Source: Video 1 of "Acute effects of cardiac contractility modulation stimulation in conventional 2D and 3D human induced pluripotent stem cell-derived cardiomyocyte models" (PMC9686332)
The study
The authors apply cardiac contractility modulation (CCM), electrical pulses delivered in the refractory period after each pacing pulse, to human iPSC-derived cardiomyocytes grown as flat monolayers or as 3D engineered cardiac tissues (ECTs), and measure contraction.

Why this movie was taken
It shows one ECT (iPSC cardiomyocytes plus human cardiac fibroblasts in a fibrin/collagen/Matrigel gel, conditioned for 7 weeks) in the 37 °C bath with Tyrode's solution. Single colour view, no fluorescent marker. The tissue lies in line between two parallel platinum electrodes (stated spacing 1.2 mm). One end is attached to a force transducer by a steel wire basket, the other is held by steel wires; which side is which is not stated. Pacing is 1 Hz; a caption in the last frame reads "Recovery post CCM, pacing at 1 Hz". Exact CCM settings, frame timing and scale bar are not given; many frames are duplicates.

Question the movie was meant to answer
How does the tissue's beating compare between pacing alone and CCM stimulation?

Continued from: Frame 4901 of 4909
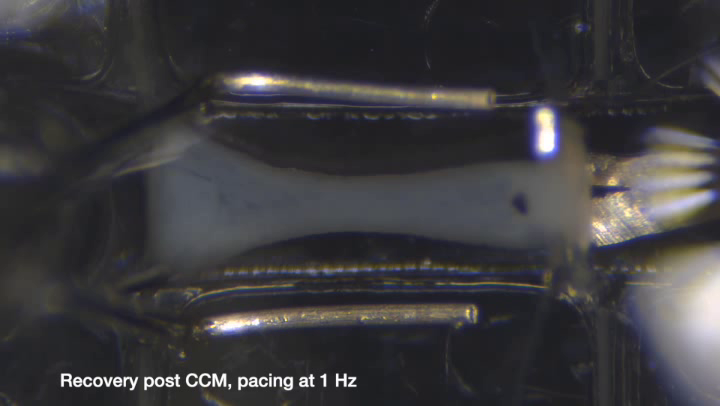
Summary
The engineered tissue is a compacted strip of human cardiomyocytes and fibroblasts, held at both ends so that shortening cells pull against a load. Pacing depolarizes the cardiomyocytes and should trigger calcium release and cross-bridge force. The strip twitches once every 30 frames, which at 1 Hz is one second, and each twitch draws the dark spot and the attached holder toward the waist by a fraction of a percent of the strip's length. Fixed structures in the bath do not move with it.

Baseline pacing runs to about frame 840 with steady twitches. CCM gas first appears at frame 865 and is last seen at 3538, about 90 beats. Each beat then shows the same order: shortening starts, gas beads both platinum electrodes near peak shortening, and both fade. The twitch grows over the first ten or so CCM beats (frames 955–1135), stays at about twice baseline, and falls back after the pulses stop (3565–4291). It ends near baseline (4551–4901). The strip relaxes between beats in every phase, so no contracture is seen.

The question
CCM makes the tissue beat more strongly without changing its rate. Relative to baseline (frames 311–850), the holder is pulled about 2.1 times as far, and the dark spot moves about 1.9 times as far, during the CCM plateau (2431–3051). The first CCM beat (865) is no larger than baseline; by the fourth (955) the pull is about 1.4 times as large. After the last pulse the next beat (3565) is still fully strengthened, the fourth (3655) is at about 1.5 times baseline, and the end of the movie is at about 1.1 times. The interval between beats and the resting length show no CCM effect, and no extra beat follows a pulse.

The limits are these. It is one tissue. The movements are small, each beat was sampled at coarse intervals and beats had to be combined, and holder movement stands in for force without calibration. Speed of contraction and relaxation cannot be compared closely. Calcium, the proposed cause, is not seen.

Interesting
1. The effect has a memory: the first pulsed beat is not stronger and the first unpulsed beat is not weaker. Loading of the sarcoplasmic reticulum over several beats would explain this, but is a guess. Isolated rabbit myocytes instead strengthened on the first CCM beat and then faded, and in whole rat hearts the gain was abolished by a beta-1 blocker [PMC4246583]. Record calcium beat by beat, probe the store with caffeine, block SERCA or the ryanodine receptor, and repeat with metoprolol.

2. The strip begins to shorten before gas from the CCM pulse becomes visible. The pulse may therefore act late in the calcium transient, although gas must lag it. Record the stimulus with the video and vary the CCM delay, polarity and duration.

3. Electrolysis gas accompanies every CCM beat seen and stops with it. Electrode products building up and washing out could also produce the slow rise and fall of the twitch. Measure bath pH and oxidants, test CCM-conditioned Tyrode's on tissue under pacing alone, and compare low-gassing electrodes.

